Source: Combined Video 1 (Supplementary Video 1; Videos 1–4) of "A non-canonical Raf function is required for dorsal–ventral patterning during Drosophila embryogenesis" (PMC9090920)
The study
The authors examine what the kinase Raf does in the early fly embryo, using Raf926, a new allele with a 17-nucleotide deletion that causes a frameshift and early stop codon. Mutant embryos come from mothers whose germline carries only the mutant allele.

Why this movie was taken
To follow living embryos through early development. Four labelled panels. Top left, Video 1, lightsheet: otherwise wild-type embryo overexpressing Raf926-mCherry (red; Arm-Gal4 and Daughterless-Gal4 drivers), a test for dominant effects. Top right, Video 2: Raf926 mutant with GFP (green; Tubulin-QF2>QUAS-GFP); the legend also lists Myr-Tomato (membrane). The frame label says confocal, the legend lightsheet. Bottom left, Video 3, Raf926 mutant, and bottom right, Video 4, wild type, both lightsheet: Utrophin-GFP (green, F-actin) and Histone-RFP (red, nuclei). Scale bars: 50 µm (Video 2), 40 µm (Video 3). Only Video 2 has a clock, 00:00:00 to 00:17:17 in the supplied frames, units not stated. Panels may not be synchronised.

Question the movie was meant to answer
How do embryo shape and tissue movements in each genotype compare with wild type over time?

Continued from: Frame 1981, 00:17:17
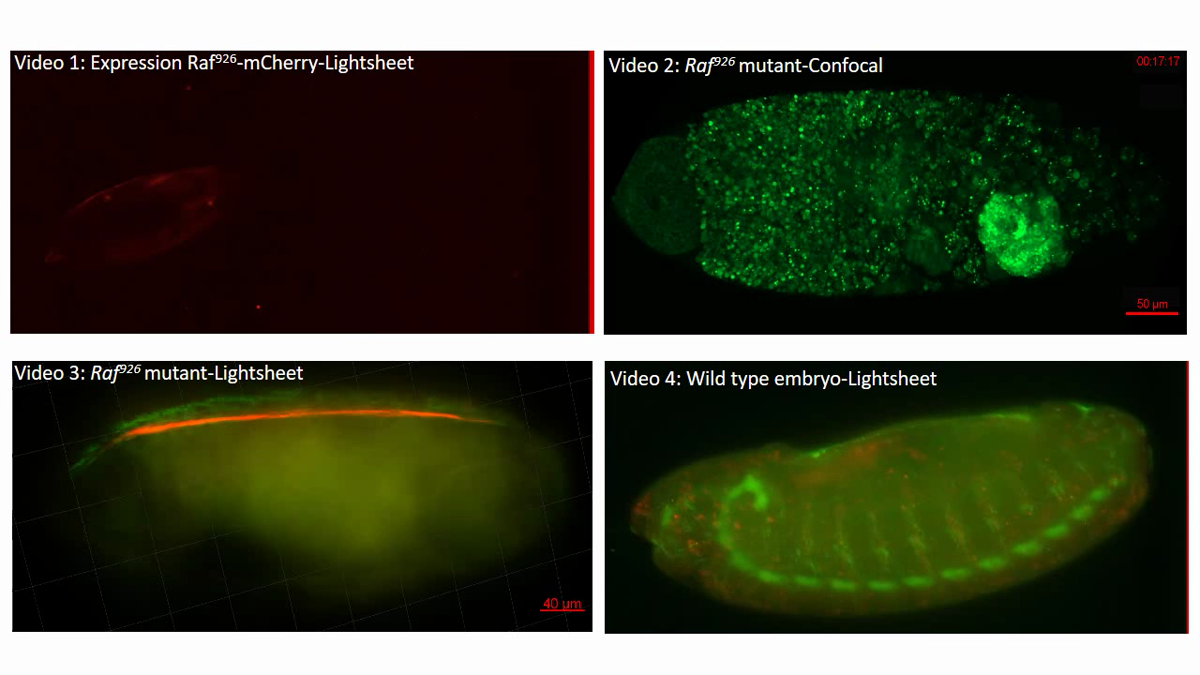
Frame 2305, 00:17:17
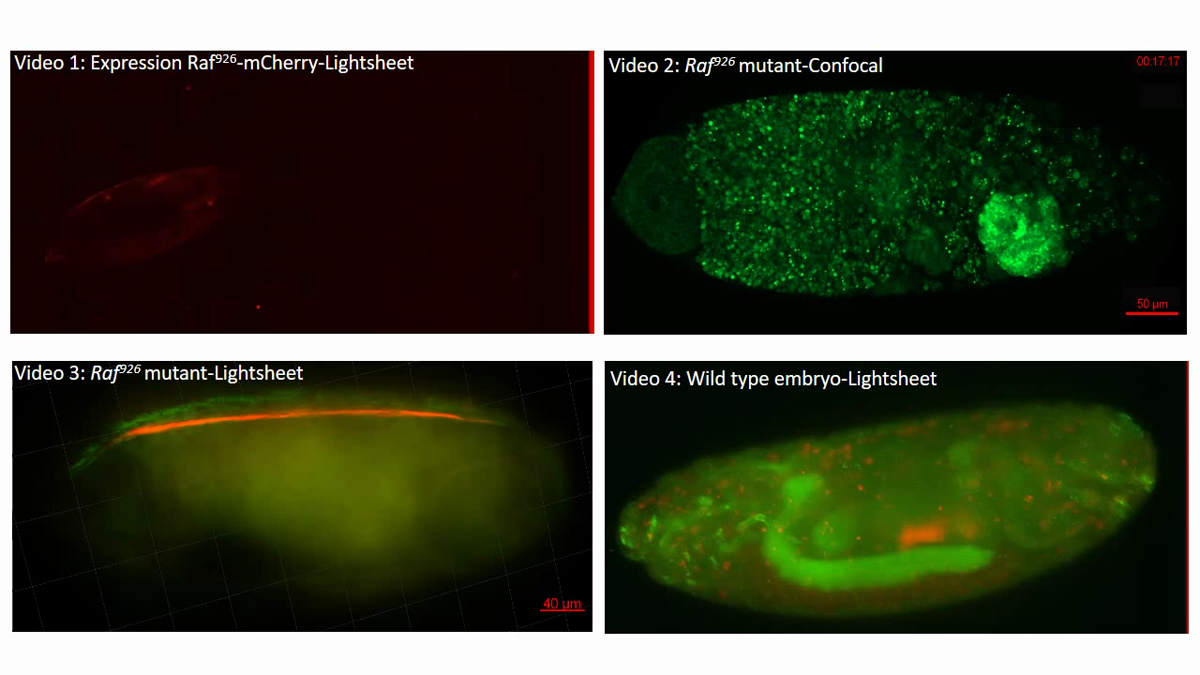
The wild-type embryo completes its body form and condenses its nervous system. The separate Utrophin-GFP blocks merge into a continuous ventral cord, which then thickens as its rear end withdraws from about 94% to 67% of body length from the head. This is nerve cord condensation, which in other fly studies depends on glia, macrophage-deposited matrix and neuronal activity. It strengthens my reading of the blocks as neuropils.

Earlier, the bright dorsal Utrophin-GFP edge, which at its longest covers about two-fifths of the body, shortens from both ends toward the middle until only a small spot remains and sinks inward. This is what dorsal closure does, as the two epidermal edges zip together over the amnioserosa; the last spot is probably amnioserosa being taken inside. The dorsal notch smooths out and the blunt head tapers as in head involution. Bright Utrophin-GFP points at both ends probably mark actin-rich sensory organs. The flank stripes fade, perhaps because the embryo turns or they leave the plane. A rounded body behind the brain may be the proventriculus; shifting patches in the trunk are probably gut contents, moved by visceral muscle.

Both Raf926 mutants, unchanged here, never showed such a cord or closed trunk, supporting failed body organisation, though ages remain unmatched.

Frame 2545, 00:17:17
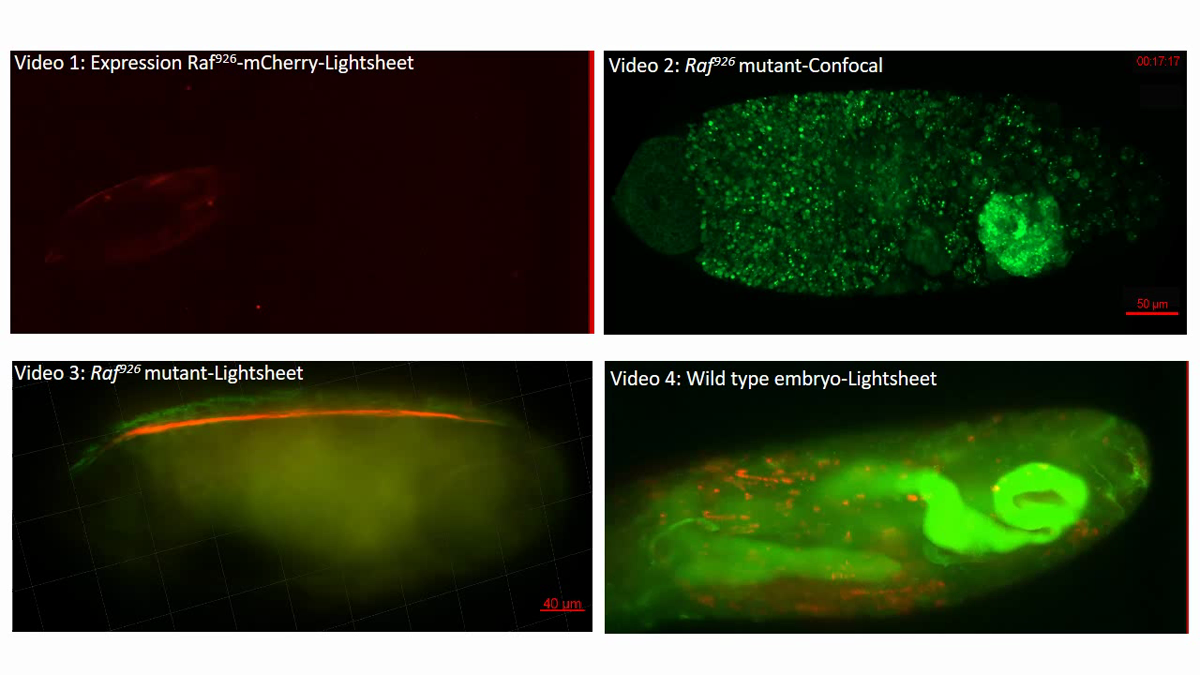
The wild-type embryo matures into an active, nearly larval animal with a coiled gut, and begins to leave its eggshell. Behind the condensed nerve cord, a tube first appears as a faint S, then brightens steeply and curls into a tight loop. It is probably posterior midgut or hindgut; its solid signal could be autofluorescent luminal contents or Utrophin-GFP on actin-rich microvilli and visceral muscle. The Raf926-mCherry embryo's gut also brightened late, so this may partly reflect normal gut maturation.

The body behind the brain briefly looks ring-shaped, supporting the proventriculus. A bright thread near the mouth shifts repeatedly, probably pharyngeal or salivary duct lining moved by muscle. Finally the body surges headward: its front no longer tapers but extends past the place where the head pole had rested, the nerve cord slides forward with it, and the tail draws in slightly. The animal is probably pushing out through the front of its shell, although the rupture itself is not resolved.

The mutants, not playing here, showed no comparable gut, although the GFP-labelled clump remains a possible remnant.

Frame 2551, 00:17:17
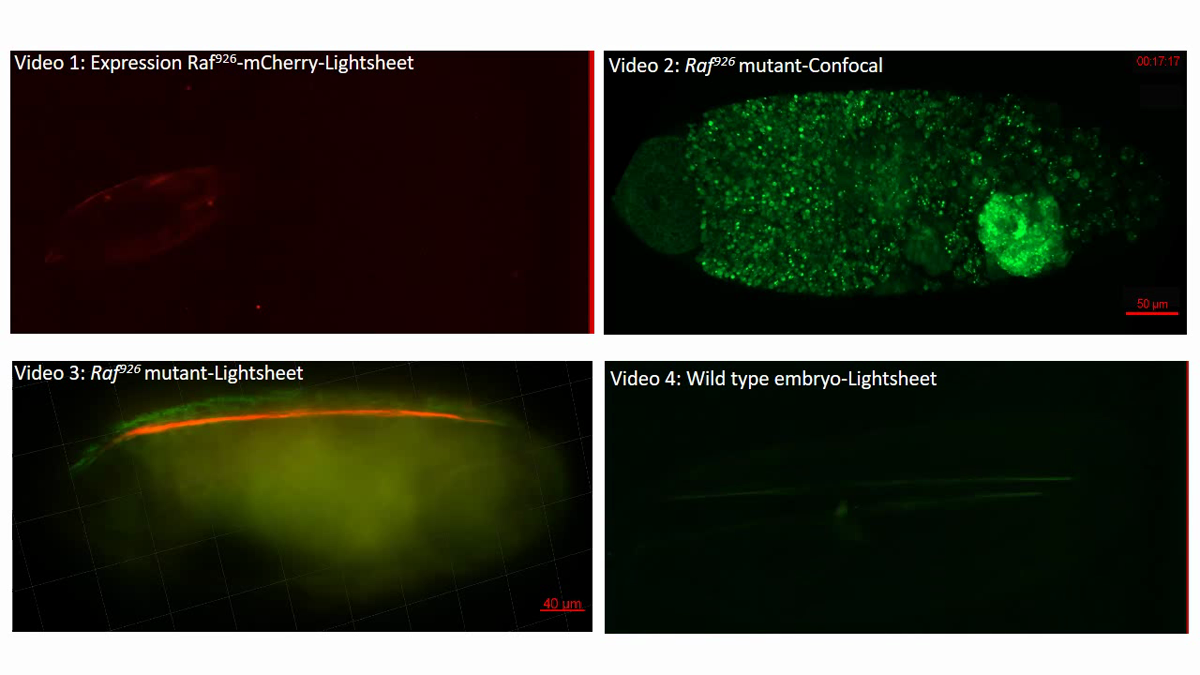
The wild-type larva has almost certainly hatched, leaving its eggshell behind. The coiled gut, nerve cord and scattered Histone-RFP puncta all disappear together, while a very dim outline of the embryo's full size stays where the embryo lay. Within it are faint lengthwise lines, probably folds in the emptied vitelline membrane, and one small dim body. Loss of every tissue at once cannot be explained by turnover of stable fusion proteins, and it follows the surge past the head end seen just before. Because the shell's outline has not moved, drifting of the whole embryo out of the light sheet is unlikely.

In other fly studies, the larva tears this membrane with its mouth hooks and crawls out by body-wall peristalsis; the tear itself is not resolved here. The Raf926-mCherry animal left a creased, empty shell in the same way. Both mutants, not playing now, ended with disorganised contents still inside, consistent with Raf being needed to complete a viable body, though their recordings' lengths are unmatched.

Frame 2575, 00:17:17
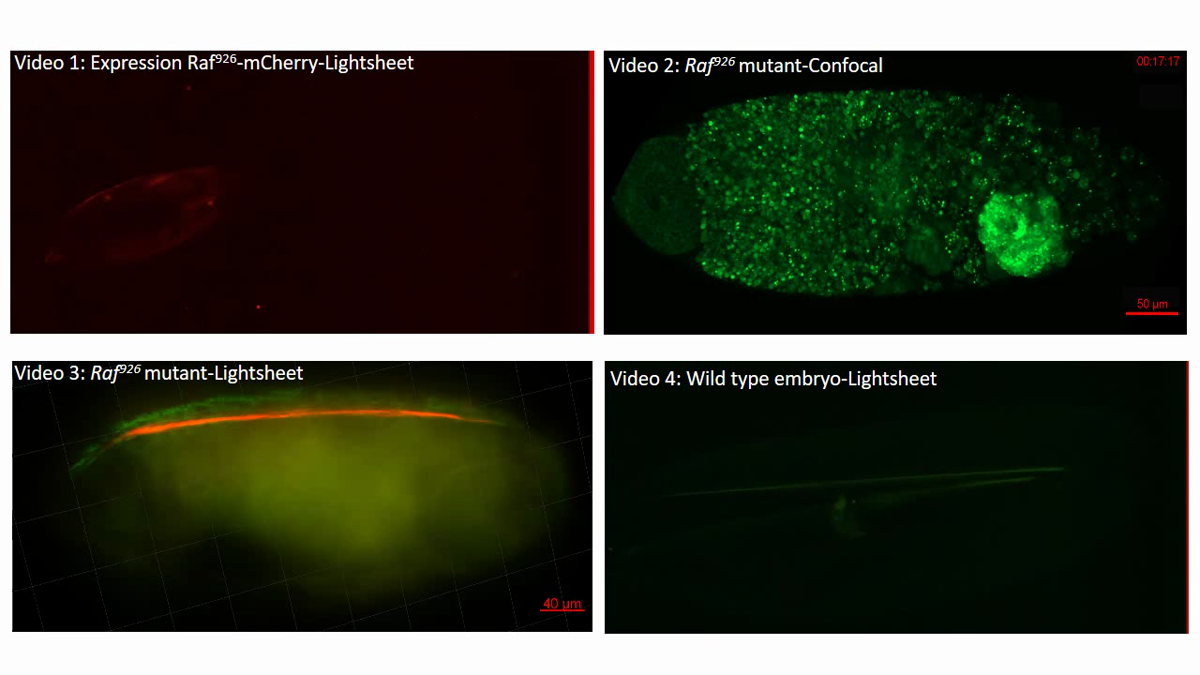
The wild-type animal does not come back into view, which strengthens the case that it has hatched. A mature embryo rolling inside its shell would probably bring Utrophin-GFP-rich gut, nerve cord or muscle back through the light sheet, but none reappears. The two faint lines tilt slightly and draw closer together early on, then barely move, as expected if an emptied, flexible vitelline membrane sags and settles passively with no larva pushing against it. The dim outline of the shell around them keeps its place. The small dim body shows a little more of its lower part but does not travel or contract, so it is probably left-behind debris or a crumpled bit of membrane.

The other three panels do not change because their playback has ended. The comparison therefore stands: wild type builds a gut and nerve cord and then leaves its shell, as the Raf926-mCherry animal probably did, whereas both Raf926 mutants are last seen as disorganised contents still in place.

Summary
Maternal Raf relays receptor tyrosine kinase signals to ERK. In other fly studies this patterns the embryo's ends and later supports epidermal survival. The panels play one after another, and only Video 2 has a clock (units unstated).

While that clock reads 00:00:00, the Raf926-mCherry embryo accumulates its protein, retracts its germband, coils its yolk-filled midgut and probably hatches, leaving a creased shell still carrying its original spots. The GFP-labelled mutant starts with dense but uneven tissue. Its sheet retracts, buckles and breaks into rounded cells by 00:10:25. By 00:17:17 a sharply bounded cap, loose cells and a hollow bright clump remain.

With the clock stopped at 00:17:17, the second mutant folds its yolk crosswise, splits and rejoins it, gathers it into one mass, then loses that form. Wild type plays last: it gastrulates, its pole cells ride forward along the back as the germband extends, the germband retracts, the dorsal side closes, nerve cord blocks merge and shorten, and a gut coils. The animal then pushes past its head pole and disappears from its shell, almost certainly hatching.

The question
The movie largely answers it in kind, not in timing. Wild type makes ordered movements: a probable ventral furrow, a cephalic furrow, pole cells moving from about 98% to 57% of body length from the head, then retraction and dorsal closure. They end in a cord whose rear shortens from about 94% to 67% of body length. The GFP-labelled mutant changes from a dense sheet (00:00:00) to loose cells and a clump (00:17:17). The second mutant moves its yolk but forms no recognisable lengthwise furrow, segments, cord or gut. The Raf926-mCherry embryo retracts its germband, coils its gut and probably hatches, arguing against a strong dominant effect.

Mutant tissues therefore move but do not hold an organised body. Timing cannot be compared, because stages, views and markers differ, playback is sequential and few embryos are shown. Blurred yolk also hides the second mutant's cells.

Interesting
1. A compact clump with a central hollow persists in the GFP-labelled mutant while its neighbours scatter. Some tissue, perhaps gut, may keep adhesion or survive without maternal Raf. Confidence is low to moderate, since dead cells can aggregate. Test with E-cadherin, endoderm and cleaved-caspase staining, and block death with p35.

2. The second mutant's early folds all run crosswise, and companion brightfield movies of other Raf926 embryos show deep crosswise constrictions too. The authors' legends report no ventral furrow and no visible nuclear Dorsal in mutants, so lost ventral fates may add to lost terminal fates here. Confidence is moderate, because this panel does not resolve cells. Test by comparing the folds with those of dorsal and torso mutants, imaged at cell resolution.

3. Gut signal rises late in both the Raf926-mCherry and wild-type embryos, despite different reporters. Autofluorescent luminal contents may contribute, separately from mCherry accumulation or gut actin. Confidence is moderate that reporter expression is not the whole explanation. Test by imaging unlabelled siblings in both channels and measuring emission spectra.

